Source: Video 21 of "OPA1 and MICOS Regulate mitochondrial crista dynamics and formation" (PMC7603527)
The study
The authors use a fast live super-resolution method, Hessian structured illumination microscopy (Hessian-SIM), together with electron microscopy, to follow mitochondrial cristae (the internal folds of the inner membrane) in cultured mammalian cells, and test what happens when proteins linked to membrane fusion or crista organisation are removed.

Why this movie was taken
It follows mitochondria over time in living cells lacking Mic10, a subunit of the MICOS complex of the inner membrane. The supplement text available does not describe this video; the matching figure legend gives the cells as COS-7 Mic10 knockout. MitoTracker Green (250 nM, 15 min), shown in grey, labels mitochondrial membranes independently of membrane potential. Single panel: the large round body is a giant mitochondrion, and the red arrowhead marks a small mitochondrion. The printed clock runs from 0.1 to 49.6, without a unit but most likely seconds, about 0.5 s between frames (100 frames). Scale bar 1 µm.

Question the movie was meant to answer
How do the small and the giant mitochondrion behave relative to each other over time, and do their shape, position or labelling change?

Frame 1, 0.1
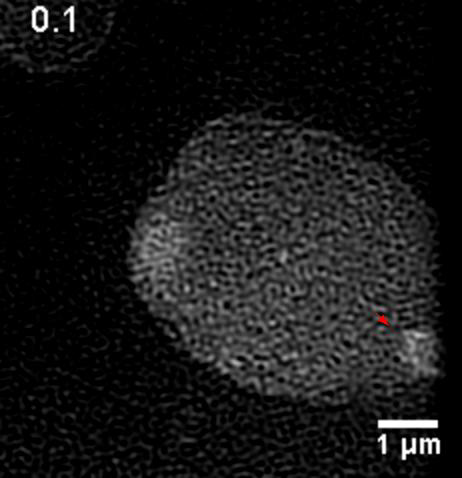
The giant mitochondrion in this Mic10-knockout COS-7 cell has lost the normal tubular form: it is a rounded body about 5 µm across, whereas mitochondria in these cells are usually tubules a few tenths of a micrometre wide. Normally the inner membrane folds into cristae that open through narrow crista junctions, where Mic10 oligomers bend the membrane. In HeLa cells, Mic10 loss removes most but not all junctions and leaves mainly large crista sheets running parallel to the boundary membrane, with concentric forms rare (PMC7361284). Mitochondria also exchange membrane and contents by fusion, with mitofusins joining the outer membranes and OPA1 the inner ones, and divide through Drp1. The movie asks whether a swollen partner can still interact with a small one.

At the start, the small mitochondrion (arrowhead) lies against or overlaps the giant where the giant's flank meets the edge of the imaged field. Only about 0.6 µm of it is visible and the field edge cuts off the rest, so its size is unknown. Its stronger MitoTracker Green signal probably means more densely packed membrane, since this dye says little about potential; overlap in depth could add to it. The giant is dimmer and fairly even, as expected if its membrane is sparse within an enlarged matrix, except for a brighter patch at the opposite edge that may be retained cristae or another apposed mitochondrion. Its fine mesh resembles reconstruction noise, so I would not read it as cristae. One frame cannot distinguish contact, fusion or budding.

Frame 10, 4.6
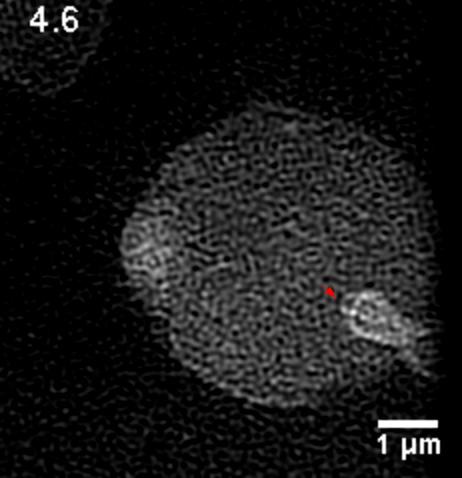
The small mitochondrion is moving inward across the giant's outline, its leading end advancing about 1.2 µm in 4.5 s (roughly 0.3 µm/s, slowing after about 2.6). This one-way movement is faster than I would expect from passive drift and fits motor-driven transport along microtubules, though neither motors nor tracks are labelled. As more of it enters the field, it proves to be a body over 1 µm long with a dimmer trailing part, bounded on one side by a thin labelled line and still cut off by the field edge. The line could be the rim of a further compartment or a drawn-out tubule.

The small mitochondrion keeps a distinct border and its stronger MitoTracker Green signal, with no visible spread into the giant, so there is no evidence yet of membrane mixing. It could be passing above or below the giant, pressing into its surface or lying inside it; a single optical plane cannot separate these. The giant's outline rounds slightly, but its size and opposite bright patch persist.

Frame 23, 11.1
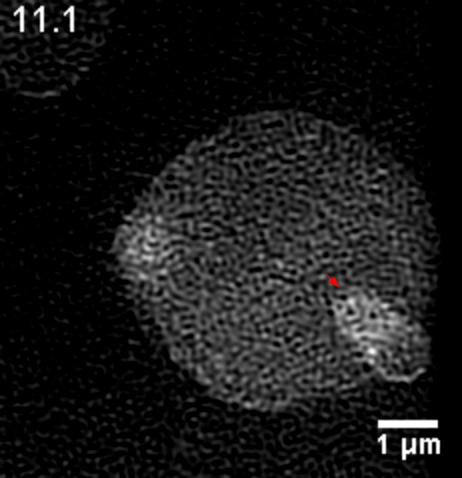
The small mitochondrion has stopped advancing and is drawing up its rear: its front end shifts by only about 0.1–0.2 µm in 6.5 s, while the trailing part comes fully into the field as a rounded lobe at the giant's margin. The lobe has a MitoTracker Green-labelled rim around a dimmer interior, suggesting a swollen, membrane-poor compartment behind a denser, probably cristae-richer front. By 11.1 the whole body is shorter and broader, about 2 µm long, whereas at 8.1 more than that was already in view. Membrane tension rounding it up once pulling stops would explain this, as would swelling or rotation into the focal plane.

The halt could mean loss of motor force or attachment to the giant. The giant's margin farthest along its flank peaks into a blunt corner near 7.6 and rounds off by about 0.2 µm by 11, a first sign that its envelope is soft. The boundary of the small one's dense region looks softer by 11.1, but its signal stays local and the giant shows no clear brightening or enlargement. This supports apposition or overlap, not demonstrated fusion.

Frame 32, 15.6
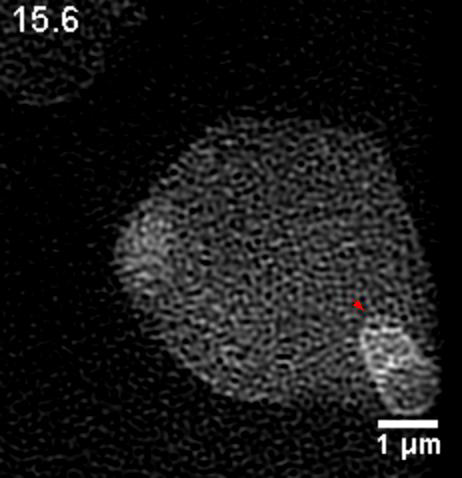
The small mitochondrion's halt was only a pause: it first settles farther over the giant, its rear lobe shifting about 0.2–0.3 µm inward by 14, and then backs out toward the giant's margin, withdrawing about 0.6 µm between about 14 and 15.6 and reaching roughly 0.7 µm/s. Reversal fits a switch between opposing motors or recoil of a stretched attachment, and argues against irreversible engulfment.

The giant deforms as it leaves. Its side flank, rounded until about 14, becomes nearly straight by 15.1, while the margin beside the retreating mitochondrion fills outward. Adhesion dragging a soft envelope would explain both, as would relaxation of a dent; a shared cytoskeletal pull remains possible, so coupling is likelier but not proven.

The small mitochondrion keeps its strong MitoTracker Green signal and distinct border, so I still see no evidence of membrane mixing. A labelled band now separates its front from the dimmer rear lobe: possibly a transverse inner-membrane sheet, or the boundary between two apposed mitochondria. Stripes during the fast phase are probably motion artefacts, not cristae.

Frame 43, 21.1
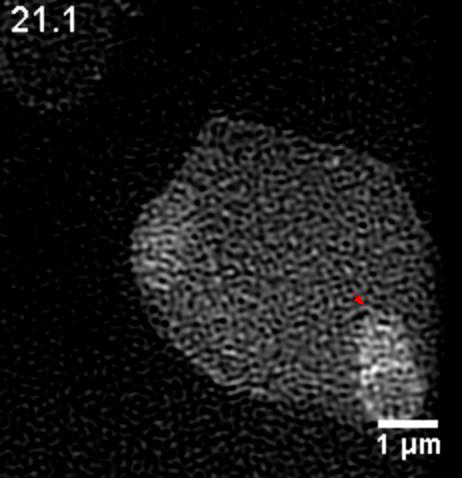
The small mitochondrion swings round in its first second here, then largely holds position beside the giant. Its front slips back by at most about 0.2 µm before nudging inward by a similar or slightly larger amount near 21, so neither full withdrawal nor engulfment follows.

From 16.6 to 19.1 the labelled band sharpens into an arch, convex toward the denser front and continuous with the rear lobe's rim. That favours a membrane boundary, either a septum or the apposed end of a second mitochondrion, over stacked cristae. The arch and outer border blur by 21.1. Membrane remodelling could do this, but tilting out of focus or motion is likelier, because the front and lobe remain brighter than the giant, with no visible spread of label.

The giant keeps deforming: its far margin draws in about 0.3 µm, its border fills outward along the small mitochondrion, and a corner appears opposite between 20.1 and 21.1. Such a sudden, local point suggests an external cytoskeletal or membrane-contact pull on a slack envelope, rather than swelling.

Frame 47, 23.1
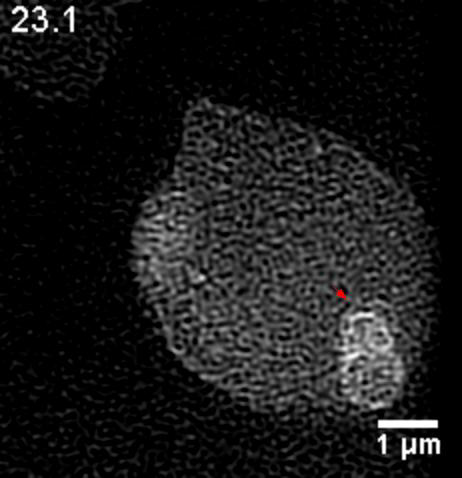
The small mitochondrion now shifts further over the giant as a unit. Its front moves about 0.3 µm and its rear lobe about 0.4 µm, both sideways and inward and mostly before 22.1, so it slides with only a slight turn toward upright. A body held at its front would instead pivot there, so this favours a pull or carriage of the whole organelle, though no track is visible. It moves roughly the way the giant's opposite corner is being drawn, as mechanical coupling or a shared cytoplasmic movement would predict.

The inner band blurs during this slide and returns by 23.1 with the front's rim, so the earlier blur was motion or tilt, not membrane remodelling. The band still separates the front, which now shows a small internal loop (perhaps a curved crista), from the rear lobe. Label remains confined, so mixing with the giant is still unsupported.

The giant's opposite corner is drawn out another 0.4–0.5 µm, and the flank beside it becomes concave. Swelling alone would round the envelope, so this favours a local pull. A dim neighbouring body moves about 0.2 µm roughly the same way, so shared cytoskeletal or cytoplasmic movement may contribute.

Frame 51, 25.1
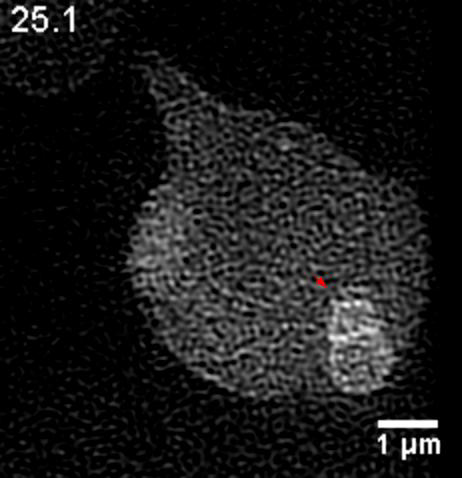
The giant mitochondrion is being drawn out into a tapering protrusion: its corner advances about 1.2–1.3 µm in 2 s (roughly 0.6 µm/s), quite steadily and in one direction. That speed and the narrow tip fit a microtubule motor pulling on a small patch of outer membrane; in other COS-7 cells, kinesin-1 (KIF5B) pulls tubules of 80–350 nm from mitochondria this way, mostly at ER contacts (PMC7478960), though this protrusion is much broader at its base. Motors are unlabelled here, so a tether to another organelle remains possible. The neighbouring body shifts only about 0.1 µm, so shared cytoplasmic flow now looks unlikely.

The rest of the envelope yields: the margins opposite the protrusion retract about 0.15–0.2 µm, and a small MitoTracker Green-rich spot near the flank slides about 0.6 µm toward the protrusion, as expected if slack membrane and contents feed forward. The small mitochondrion moves 0.3–0.4 µm the same way, keeping its place near the margin, which strengthens the case for mechanical coupling.

Its band and denser MitoTracker Green label persist, without evident mixing. The loop I suggested might be a crista is no longer recognizable, so that reading is weak.

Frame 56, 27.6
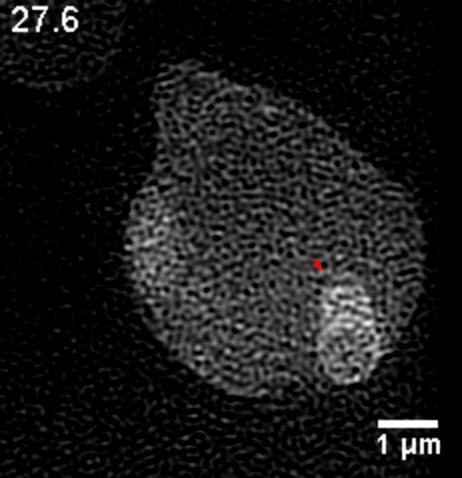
The giant mitochondrion loses its pull and recoils. Its protrusion keeps extending until about 26.6, another 0.7 µm at a speed similar to before, and comes alongside the neighbouring body. It then shortens by more than 1 µm within about a second, leaving a blunt corner. Slow extension followed by faster collapse is what I would expect if a motor or tether lets go and membrane tension draws the protrusion back. The flank beside its base bulges outward by several tenths of a micrometre as it shortens, suggesting that membrane and contents return to the body rather than that the tip merely tilts out of focus. No separated fragment is visible, so fission is unsupported, and the close approach leaves no lasting bridge to the neighbour.

The small mitochondrion moves about 0.2–0.3 µm inward, mostly before 26.6, but does not spring back with the protrusion. That weakens my case for direct mechanical coupling. Its band and denser MitoTracker Green label persist, still without evident mixing.

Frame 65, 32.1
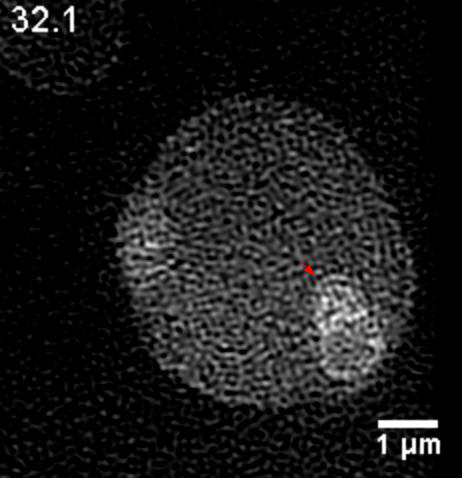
The giant mitochondrion finishes its recoil by rounding up. After the fast collapse, its blunt corner is lost as a distinct point by about 29, and that end then draws in more slowly, roughly 0.5 µm in 4.5 s, while the concave flank fills and the opposite margin moves out 0.15–0.2 µm. Fast then slow is what I would expect of a viscous body relaxing under membrane tension once a local pull ends, with matrix flowing back. Swelling isn't needed, since one end gains as the other loses. Return to a smooth oval shows that the distortion was reversible.

The small mitochondrion stays within about 0.1–0.2 µm of its place, and the giant's margin spreads past its rear lobe until it lies wholly within the outline. This is a change in overlap, not demonstrated engulfment, and its relative stillness further weakens firm coupling. Its inner band is clearest near 30 and less regular later, probably through tilt; its stronger MitoTracker Green label stays confined, so mixing remains unsupported.

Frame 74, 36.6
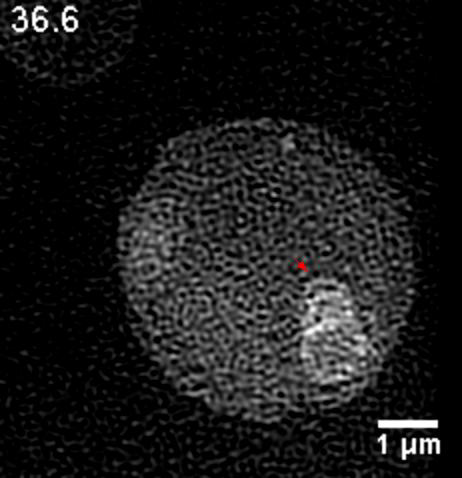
The giant mitochondrion keeps relaxing after its recoil, now toward a nearly circular outline. The end that had been drawn out retracts another 0.3–0.4 µm, gradually, while the opposite margin advances about 0.2–0.3 µm, mostly after 34. Its width hardly changes, so this is best explained by rounding under membrane tension plus a small shift of the whole body, not swelling. The MitoTracker Green-rich spot near the retracting end moves back with it. A spot here was already visible before the protrusion formed, and it has been carried toward the protrusion and back, so it is more likely a feature of the giant (a gathered membrane fold or a retained crista) than an unrelated object above or below, though an object stuck to its surface would behave the same.

The small mitochondrion drifts only about 0.25 µm sideways, farther inside the outline. Its band blurs near 34 and is sharp again at 35–36, supporting my view that such lapses come from tilt. By 36.1 the front is narrower than the rear lobe, with a step at the band, so a boundary between two compartments, either a septum or two apposed mitochondria, remains the best reading. The border and stronger label persist, so close overlap alone has not produced detectable mixing.

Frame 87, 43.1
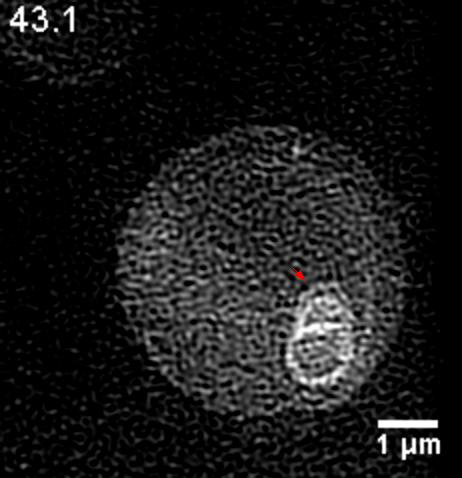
The small mitochondrion stays within the giant's outline without merging. Over 6.5 s it drifts only about 0.2 µm as a unit, while its MitoTracker Green signal rises by about a tenth and the giant's slips by a few percent, the opposite of what sharing label would do. By 40–43 its rim and inner band are sharp, so the rise is probably because it lies steadier and better in focus, though denser membrane packing would look alike. The band spans its full width, joins the rim on both sides and often outshines it, as expected where membranes lie back to back: a septum of folded inner membrane or two apposed mitochondria. A waist at the band, clearest at 41–42, supports either. The front now also looks like a rim around a dimmer interior, so my cristae-rich front is less secure; its internal lines change between frames.

The giant's end nearest the small mitochondrion tapers slightly around 38, then rounds again by 41, consistent with a weak, transient pull on a compliant envelope. Its opposite bright patch fades and becomes less distinct, through defocus or dispersal of retained membrane. The giant does not enlarge, so I still see no evidence of fusion.

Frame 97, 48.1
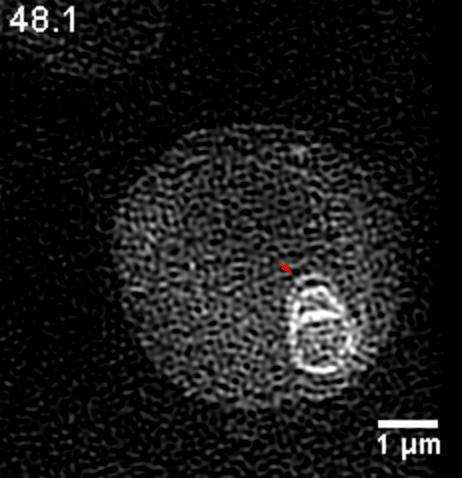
The small and giant mitochondria remain separate compartments, lying over or against each other without detectable membrane mixing. The small one drifts only about 0.15–0.2 µm inward as a unit, and the giant's nearest margin draws in by a similar amount. That could reflect shared cytoplasmic movement or weak contact, and is too small to revive firm coupling. The neighbouring body moves about 0.5 µm while the giant stays rounded, so no lasting tether between those two is apparent.

The band still spans the small mitochondrion. By 46.6–48.1 the waist is nearly lost on one flank, so the front and rear lobe have slightly realigned, or the pair has rolled. A persistent waist would have hinted at Drp1 constriction; this gives no sign of progressive division. The band's apparent thickness varies, probably with tilt, so a folded septum and two apposed mitochondria remain equally possible. The faint line outside the front may be reconstruction ringing, so I would not call it an outer membrane.

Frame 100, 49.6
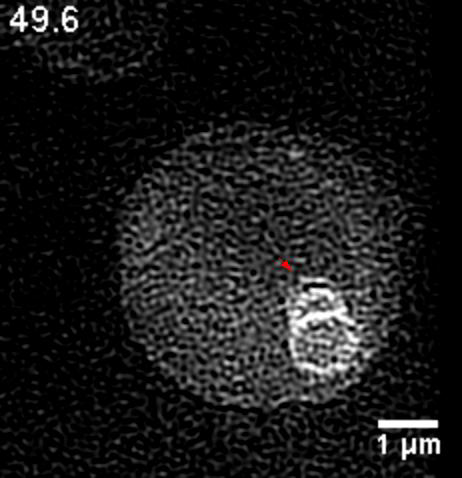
The small mitochondrion holds its place within the giant's outline and shows no sign of fusing: over 1.5 s neither moves or changes size by more than about 0.1 µm. The band still divides the small mitochondrion at 49.6 and joins the rear lobe's shoulder, with the front again slightly narrower. The near-loss of the waist at 48.1 was therefore probably a tilt or roll, not lasting realignment. The line outside the front weakens and returns within a second, which fits ringing better than a stable membrane.

Over the whole recording, the small mitochondrion moved, turned and came to lie over or against a giant that deformed and recovered, yet its border persisted and its MitoTracker Green signal rose from about 2.4 to 3.3 times the giant's after 35. Complete membrane merger is thus unsupported. Joining of the outer membranes alone, with the inner ones kept apart, would escape a dye that mainly shows inner membrane, and so would brief exchange of soluble matrix. About 50 s without a control cannot show whether Mic10 loss prevents fusion, or whether these two were ever in molecular contact.

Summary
Mitochondria normally balance fusion and division while motors move them, and MICOS, including Mic10, holds cristae at their junctions. In this Mic10-knockout cell, a swollen giant about 5 µm across stays mechanically compliant while a small, more strongly labelled mitochondrion moves relative to it. The small one enters the imaged field and advances about 1.2 µm by 4.6, probably along microtubules, pauses by 11.1, backs out about 0.6 µm between 14 and 15.6, then turns and slides inward again. From about 20 to 26.6 the giant is drawn into a tapering protrusion, at about 0.6 µm/s after 23. Most of it collapses within about a second, and the body rounds up by 36.6. A local pull followed by release and recoil under membrane tension explains this best, though no motor or tether is labelled. From about 32 the small mitochondrion lies wholly within the giant's outline, drifting slowly and keeping its border and inner band to 49.6. Neither complete fusion nor division is visible.

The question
The movie answers this partly. Position and shape change clearly: the small mitochondrion goes from the giant's margin (0.1) to within its outline (36.6, 49.6), about 1.7 µm net at its front, with a retreat on the way (15.6). The giant distorts (25.1) and recovers without enlarging (36.6). MitoTracker Green shows no transfer. The small mitochondrion's signal stays about 2.3–2.5 times the giant's until 35, then climbs to about 3.3 times by 48.6: it brightens by roughly a fifth, probably through better focus, while the giant dims by about a tenth, probably through bleaching. Complete merger is therefore unsupported. A single plane cannot tell overlap from indentation or engulfment, the dye would miss outer-membrane fusion alone or brief matrix exchange, and without wild-type cells no behaviour can be assigned to Mic10 loss.

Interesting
1. The giant extends and retracts a protrusion of about 2 µm (21–29), and a labelled spot near its flank is carried toward it and back. This could be motor-driven tubulation, known in COS-7 cells (PMC7478960), failing on a swollen body. I am confident of the shape change, moderately of a local pull, and unsure of its source. Imaging microtubules and ER, with KIF5B knockdown or brief nocodazole, would test it.

2. A labelled band repeatedly divides the small mitochondrion (15.6, 25.1, 49.6). It could be an inner-membrane septum, such as forms when inner membranes fail to fuse after outer-membrane fusion (PMC7361284), the wall of a spherical crista, which this study reports in Mic10-knockout HeLa cells, or two apposed mitochondria. I am confident that it persists, but not of its identity. Photoactivating matrix GFP on one side would test continuity, and correlative electron tomography would count the membranes.

3. The small mitochondrion settles within the giant's outline without merging. In the study's other movie of these knockout cells (Supplementary Video 20), two small ring-shaped mitochondria also end up within a giant's outline, and one loses its ring and becomes a diffuse patch; so this is not a single case. It could be simple overlap, or contact with incomplete fusion, and I cannot choose between them here. Fast volumetric imaging with separate outer-membrane and matrix markers, in wild-type, knockout and Mic10-rescued cells, would distinguish them.

